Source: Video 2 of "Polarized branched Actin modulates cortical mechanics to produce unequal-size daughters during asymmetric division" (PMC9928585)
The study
The authors film sensory organ precursor (SOP) cells dividing in the dissected pupal notum of Drosophila. An SOP normally divides into a smaller anterior cell (PIIB) and a larger posterior cell (PIIA). They ask how cortical Actin relates to daughter-cell size.

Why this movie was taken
It is part of the experiments that move an Actin regulator to a chosen pole. The SOP expresses WAVE-GFP (WAVE is a cortical regulator of Arp2/3, which makes branched Actin), Lifeact-mCherry (Actin) and GBP-Pon, an anti-GFP nanobody fused to the localization domain of Pon, designed to bring WAVE-GFP to the anterior cortex; all under the Neuralized promoter. Three views of the same cell: left, WAVE-GFP (green); middle, Lifeact (red); right, Lifeact in a colour scale where redder means brighter and blue dimmer. Spinning disk confocal, probably maximum projections. The axis is not labelled in the frames. Printed clock 00:00 to 15:55 (apparently min:s). Scale bar 5 µm.

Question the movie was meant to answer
When WAVE is targeted to one pole, where is cortical Actin during division, and how do the sizes of the two daughters compare?

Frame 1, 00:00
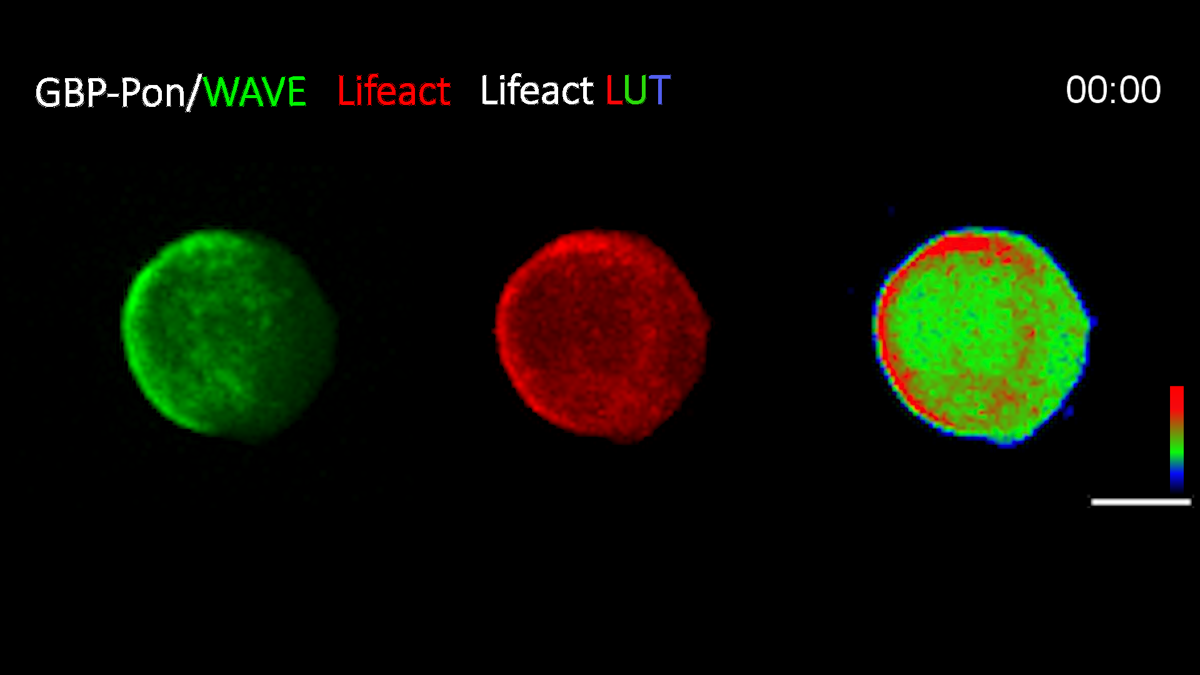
A sensory organ precursor rounds up to divide and polarizes its cortex, with the Par complex at the posterior pole and Pon and Numb at the anterior. The division normally gives a smaller anterior PIIB and a larger posterior PIIA, which inherit different fates. Beneath its membrane, an Actin cortex sets how the surface resists bending and how it bears tension. WAVE activates Arp2/3, which nucleates branched filaments. Here the nanobody on Pon's localization domain should capture WAVE-GFP at the Pon pole, testing whether excess branched Actin on one side changes the size of the daughter that forms there.

The cell is a single, nearly round body about 10-11 µm across with no furrow, so it is probably in mitosis before anaphase, although neither chromosomes nor spindle is labelled. Targeting has already worked: WAVE forms a broad crescent over one pole and fades toward the other. That pole is presumably anterior, judging from Pon's known localization. Lifeact is also strongest along this cortex and weaker opposite, which fits local Arp2/3-driven assembly, though Lifeact cannot distinguish branched from unbranched filaments. Cortical asymmetry therefore precedes any visible difference in shape between the two halves.

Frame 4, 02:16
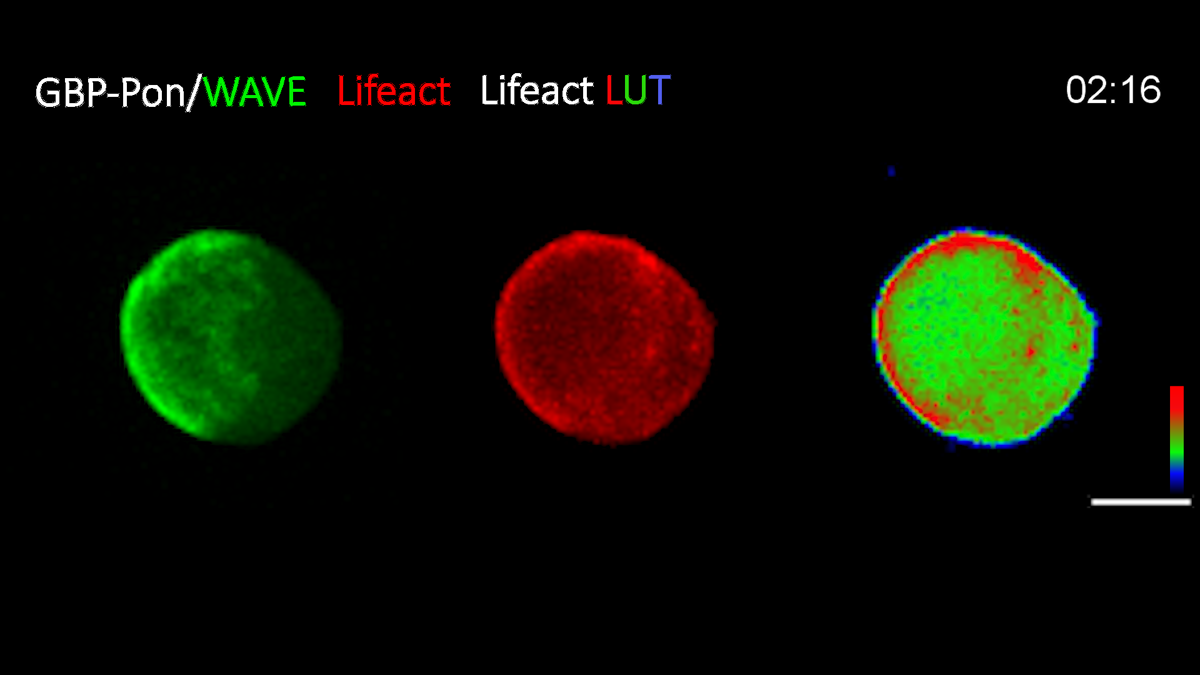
The SOP holds its polarized cortex for these two minutes and has not begun to cleave. WAVE still caps the presumed anterior pole; the far cortex is no poorer in WAVE than before, but the cap now ends a little more sharply near mid-cell. This fits continued capture by GBP-Pon as the Pon domain tightens during mitosis, though a small rotation of the cell in the projection could also sharpen the border.

Actin follows WAVE less closely than at the start. Lifeact thins slightly at the centre of the WAVE pole and rises by about a quarter at the opposite pole, so the pole-to-pole ratio falls from about 1.9 to 1.4. It also extends further along one flank, past the WAVE-rich cortex, ending in a bright patch. That flank has flattened, and the WAVE-poor half tapers slightly. Filaments there probably come from nucleators other than the captured WAVE, or have begun to flow from the pole; a one-sided patch without ingression is not yet a contractile ring. The cell is probably in late metaphase or close to anaphase onset.

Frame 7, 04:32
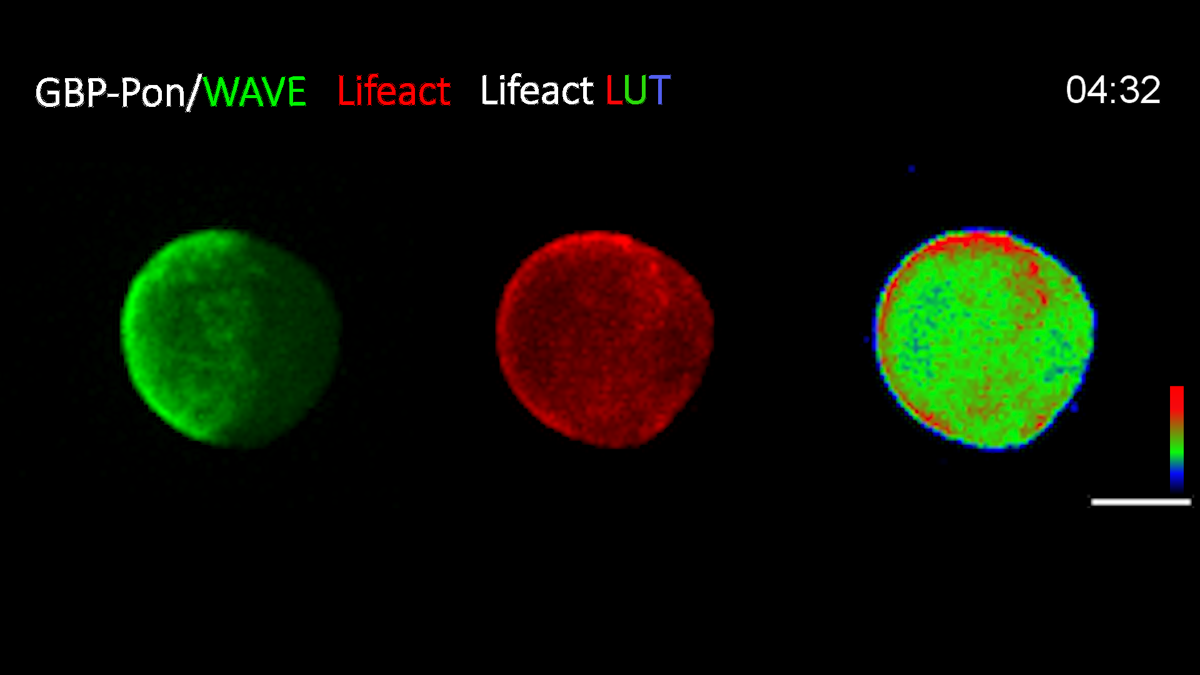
The SOP is still uncleaved, but its Actin cortex is thinning at the poles before the cell visibly elongates. Lifeact at the centre of the WAVE pole has dropped from a thick band to a thin rim, and low-signal zones now lie inside both ends of the presumed division axis. Strong Actin persists on one flank, with patches reaching toward mid-cell and a small new accumulation on the opposite flank of the WAVE-poor half. Bleaching alone would not produce this pattern.

This fits the start of polar clearing, by local disassembly or flow toward the equator, as in other cells entering anaphase. The spindle poles displacing cytoplasmic Actin could also contribute to the dim zones in a projection. WAVE itself stays capped at its pole, so Actin there falls without matching WAVE loss: recruitment biases Actin, but turnover or contractility probably also sets its level. The flanks of the WAVE-poor half look flatter, yet neither is ingressing.

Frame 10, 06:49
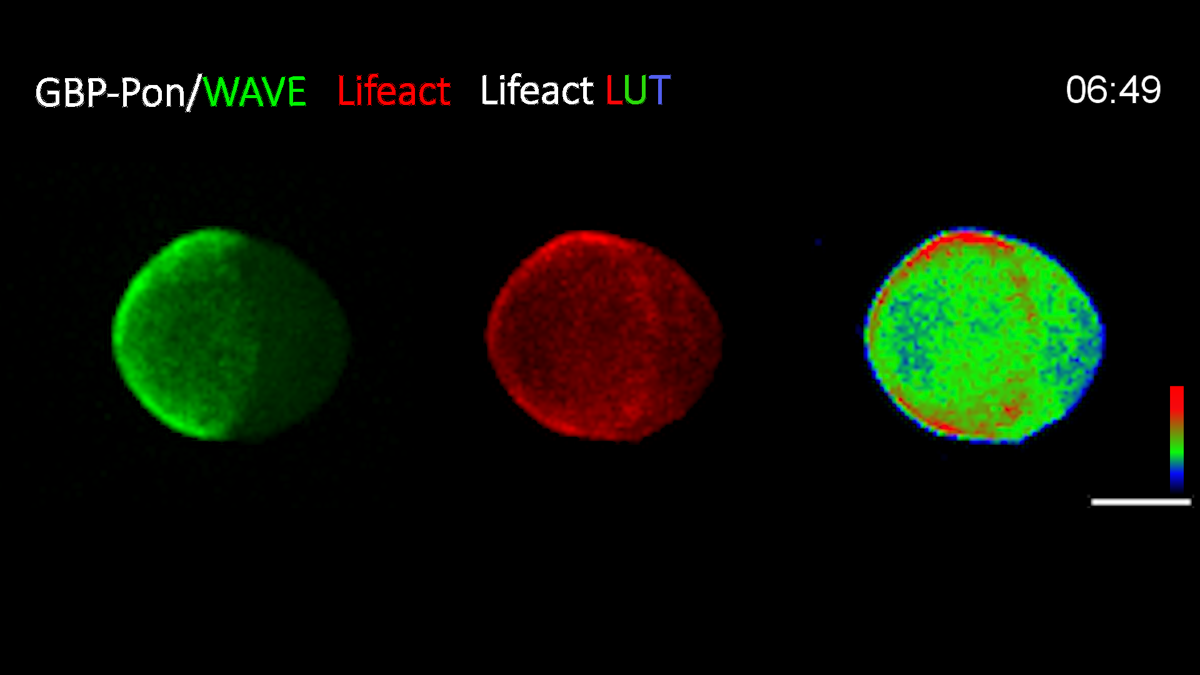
The SOP has probably entered anaphase: it lengthens by about 1 µm along the WAVE axis while Actin keeps leaving both poles. A faint, curved Actin line crosses the cell between the flank patches, but it is probably not a new contractile ring: a similar line was already there in the round cell at 00:00, about 8 µm from the WAVE pole, and it stands out little more now. It may mark the edge of the Actin-rich cortex. One flank shows a slight corner, without clear ingression. Known furrow signalling activates RhoA at the equator, recruiting formins and myosin; neither is labelled here.

Polar clearing is unequal. The WAVE-poor pole loses nearly all its Actin rim and bulges into a taper, whereas the WAVE pole keeps a thin rim, about a third weaker than at 00:00, and Actin-rich shoulders. WAVE-driven branching probably stiffens its own side, letting pressure expand the weaker pole, but rigidity is not measured here.

The Actin line lies about 1 µm beyond the WAVE edge, some two-thirds of the way toward the WAVE-poor pole. Where the furrow will form cannot yet be read from it.

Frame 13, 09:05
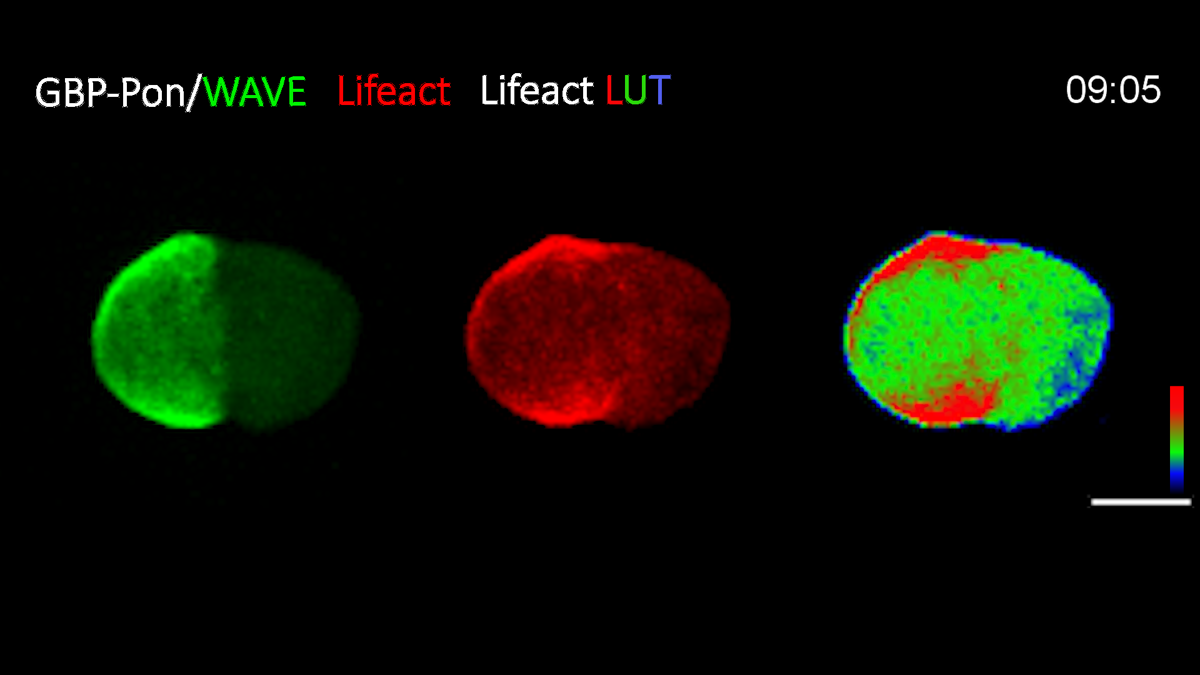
The SOP is in anaphase and begins to cleave. It lengthens to about 13.5 µm, narrows, and forms shallow indentations on both flanks, just beyond the edge of the WAVE cap. Lifeact has thickened into dense shoulders that run about 1 µm past the WAVE-rich cortex to these notches, so they probably combine WAVE-side cortex with the first equatorial Actin. The faint Actin line across the cell has largely dispersed.

WAVE moves with this change: it dims at the pole, brightens in the shoulders, and ends in a much sharper border. Flow of cortex from pole toward furrow could carry both proteins, though local assembly could contribute. The WAVE pole regains a little Actin, while the opposite pole stays nearly bare.

The WAVE-poor half expands from about 5 to 7 µm along the axis, while the WAVE half hardly changes, so the two are nearly equal in length. The WAVE half is slightly wider, but notches this shallow do not fix the daughters' sizes. Cytoplasm probably moves toward the Actin-poor pole, whose weak cortex may yield more easily, although border movement or rotation could contribute.

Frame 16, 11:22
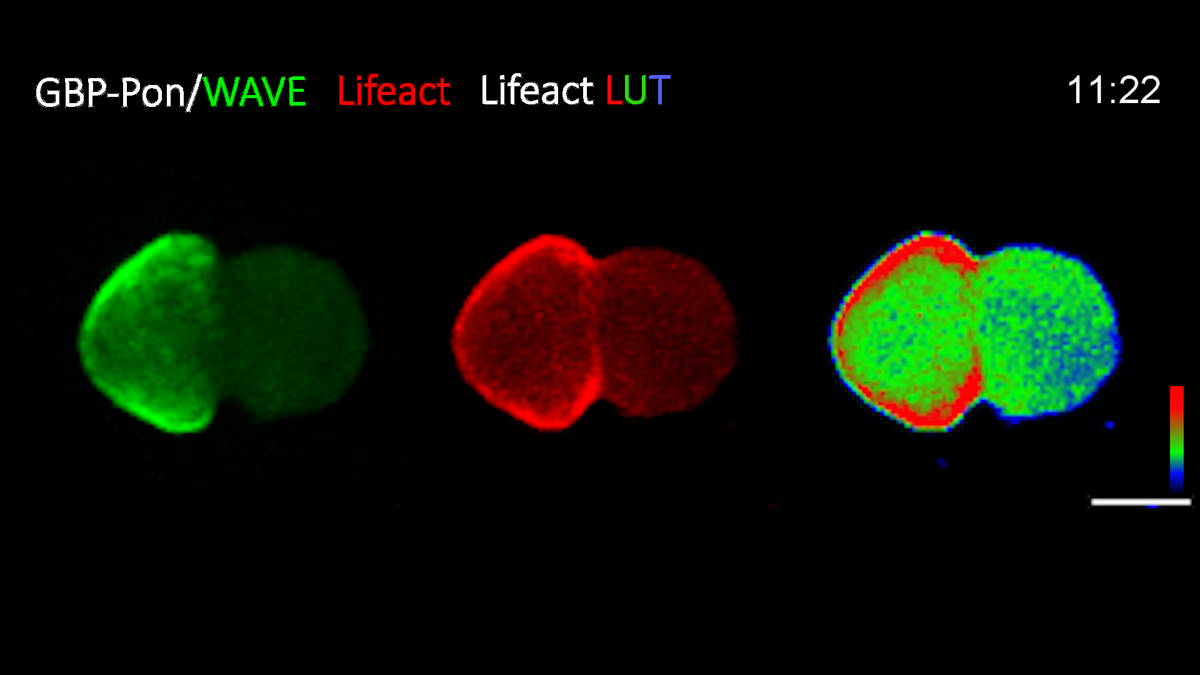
The SOP is now in cytokinesis: the furrow cuts in from both flanks at the edge of the WAVE domain, and the neck narrows from about 9 to 7 µm. Lifeact now forms a line crossing the cell at this plane, linking dense patches on the flanks, as expected of a contractile ring. This Actin is continuous with the WAVE-side cortex, so ring and WAVE-dependent filaments cannot be separated here.

Actin asymmetry has sharpened. The rim thickens on the WAVE-rich flanks and also across the WAVE pole, regaining most of what it lost in early anaphase, although WAVE there has weakened. The opposite pole stays bare. An untargeted SOP in the same study also clears its poles in early anaphase, then rebuilds Actin at the posterior one. Here the rebuilding happens at the presumed anterior pole instead, probably because WAVE is held there.

WAVE-rich flanks straighten into a blunt cone, whereas the Actin-poor half rounds up. Branched Actin probably raises bending rigidity, favouring a flatter surface. The presumed anterior half is slightly longer (7.6 versus 7.2 µm) and wider (about 10 versus 9 µm), covering some 15% more area.

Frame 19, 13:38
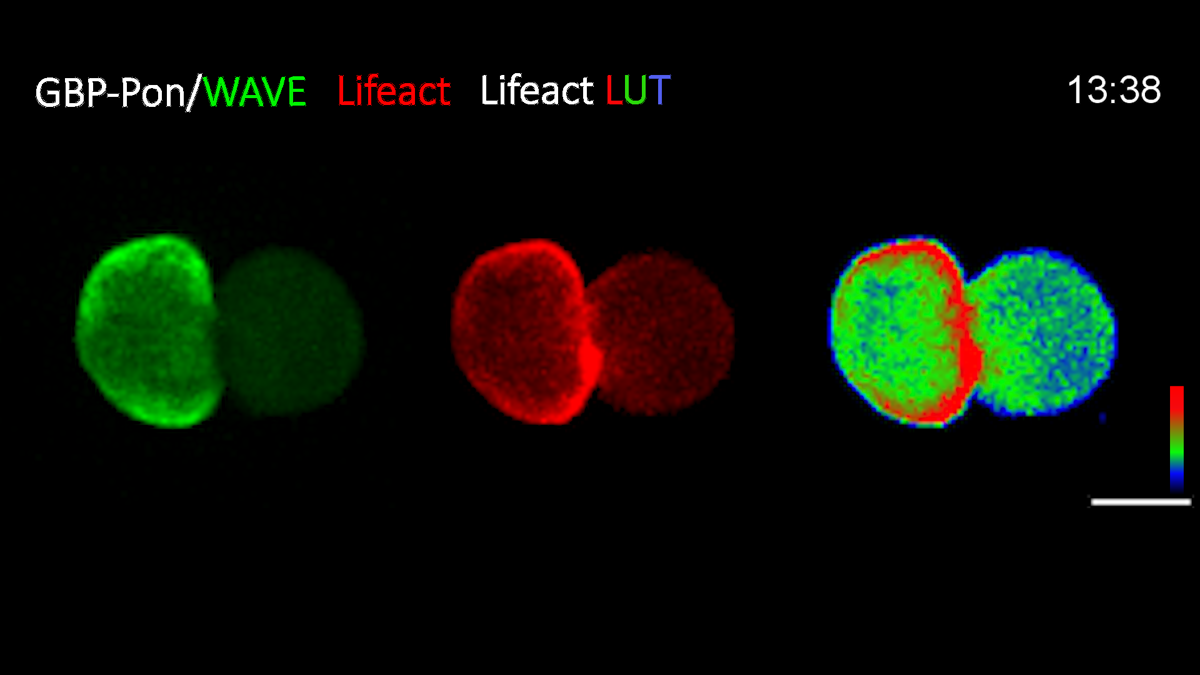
The SOP continues cytokinesis, its neck narrowing from about 7 to 5.5 µm. Ingression is uneven: one side of the furrow advances about 1.3 µm toward the axis, the other only about 0.3 µm. Lifeact becomes densest in a patch about 2 µm long on the slower side, where the flank patches had been more even. The ring may be assembling unevenly, or converging cortex may be piling up there; tilt of the ring in the projection could exaggerate the difference.

The presumed anterior daughter's Actin shifts toward the furrow: it now lines the shoulders and the face folding inward, while the pole loses about 40% of its signal and the outer flanks their thick band. WAVE falls less there and stays almost wholly in this daughter. Its blunt cone rounds into a broad dome as Actin leaves those flanks. That timing supports a flattening effect of dense cortical Actin, although lower tension could also round the surface.

The Actin-poor daughter is nearly spherical. It measures about 7.4 by 8.5 µm against 7.2 by 9.8, so the WAVE daughter keeps close to a fifth more projected area and the normal size asymmetry looks mildly reversed.

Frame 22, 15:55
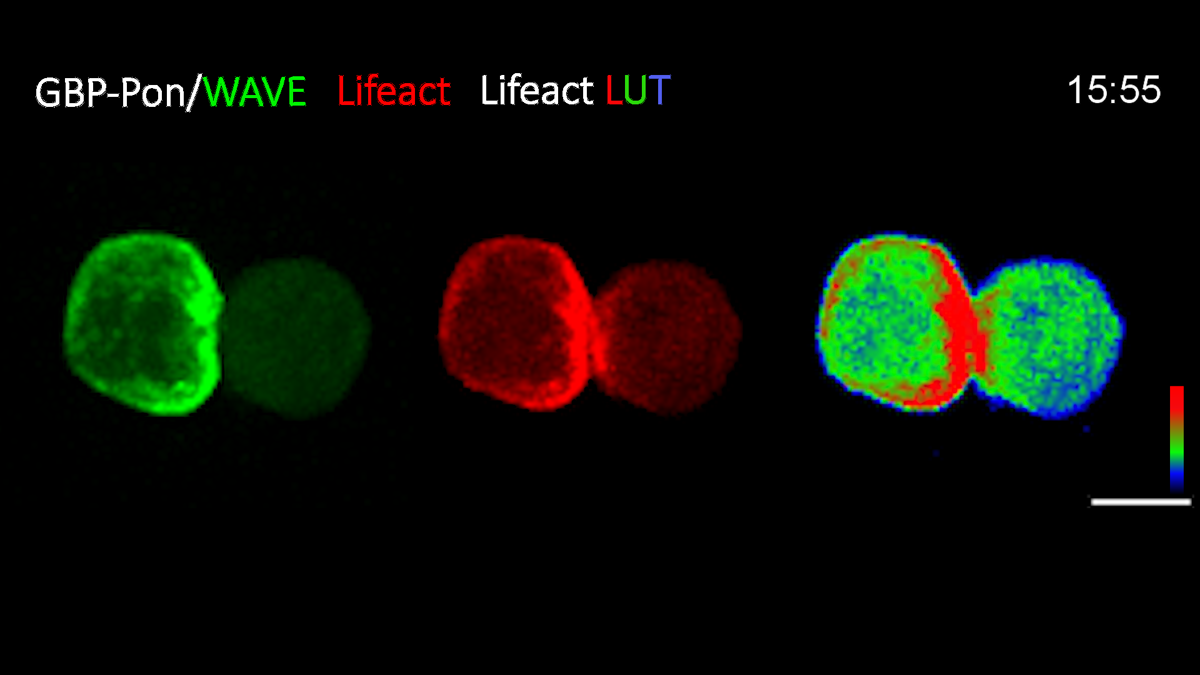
The SOP is late in cytokinesis, its neck narrowing from about 5.5 to 4.5 µm, and the presumed anterior daughter now builds Actin mainly on the face meeting its sibling. WAVE, weak on that face before, forms a bright, uneven patch there and weakens over the outer cortex. Lifeact follows the same pattern, thick on the new face and thinner on the outer flank where it had been strongest, so WAVE and Actin now match around this daughter more closely than in anaphase. Local Arp2/3 activity could reinforce the new interface, though inward-folding cortex may also carry WAVE along. An untargeted SOP in the same study builds a dense Actin patch between its daughters too, so this enrichment is probably a normal step that captured WAVE joins.

A thinner Actin strip lies beside it at the neck, perhaps the contractile ring or the sibling's cortex. Elsewhere the sibling stays Actin-poor.

The WAVE daughter now measures about 8 by 9.2 µm against 7.6 by 8, so the normal asymmetry looks reversed in projection. Projected areas change little during ingression, giving no clear sign of cytoplasm crossing the neck. Enriched Actin therefore accompanies the larger daughter here, arguing against its simply squeezing that side smaller.

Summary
A dividing SOP normally makes a smaller anterior PIIB and a larger posterior PIIA. Here GBP-Pon is designed to hold WAVE-GFP at the anterior cortex, where WAVE can activate Arp2/3 to build branched Actin. At 00:00 the round cell already carries a WAVE crescent at the presumed anterior pole, with Lifeact strongest along it. By 04:32 Actin thins at both poles although WAVE stays capped. At 06:49 the cell lengthens and the WAVE-poor pole loses nearly all its Actin rim. At 09:05 shallow notches appear just beyond the WAVE border, beside dense Actin shoulders, and WAVE itself shifts from pole to shoulders. By 11:22 Actin has rebuilt at the WAVE pole but not at the opposite one. From 11:22 to 15:55 the neck narrows from about 7 to 4.5 µm, and WAVE and Actin move to the face meeting the sibling. The likely link is mechanical: an Actin-rich cortex resists bending and shrinkage differently from an Actin-poor one, but neither tension nor stiffness was measured.

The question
Cortical Actin lies mainly on the WAVE side throughout division: along the crescent (00:00), in the flanks and shoulders (09:05), around the pole and flanks (11:22), then at the new interface (15:55). The WAVE daughter is broader once the furrow is clear (11:22, about 15% more projected area) and ends about 20-27% larger; the outlines drawn on the closing image differ by about 40%. An untargeted SOP in the same study does the opposite: Actin returns to the posterior pole, and that daughter is about 1.6 times larger in area. If WAVE marks the anterior side, the normal asymmetry is reversed. The movie answers clearly for Actin and only partly for size: it shows one cell, eight images about 2:16 apart, without volumes or an axis label, and the neck is still open. It shows association; causation needs many targeted and untargeted cells.

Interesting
First, Actin falls at the WAVE pole while WAVE remains (04:32, 06:49), then returns as WAVE there weakens (09:05, 11:22). Early-anaphase clearing, turnover or limited WAVE activation may override recruitment. Polar Actin clearing independent of the ring is known in HeLa cells (PMC8490981). The mismatch is fairly certain, its cause is not. Photobleaching Lifeact locally and imaging an Arp2/3 subunit could separate these.

Second, the Actin-poor half expands as the cell lengthens (09:05), yet the WAVE daughter is larger from 11:22 onward, and areas change little while the neck narrows. Size may therefore be set mostly by where the furrow forms, with a small late contribution from flow. Outline uncertainty and tilt leave this moderate. Volume measurements over time, with tracked cytoplasmic particles and local laser ablation of the cortex, would test it.

Third, WAVE and Actin brighten on the WAVE daughter's new face at 15:55. Untargeted SOPs also enrich Actin there, and Arp2/3 with WASp is known to be needed for an Actin-rich apical structure at this interface (PMC11240559). This could be fresh assembly or cortex carried in by the furrow. The enrichment is clear, its origin uncertain. Photoconverting outer-cortex WAVE before ingression, or acutely inhibiting Arp2/3, could distinguish them.

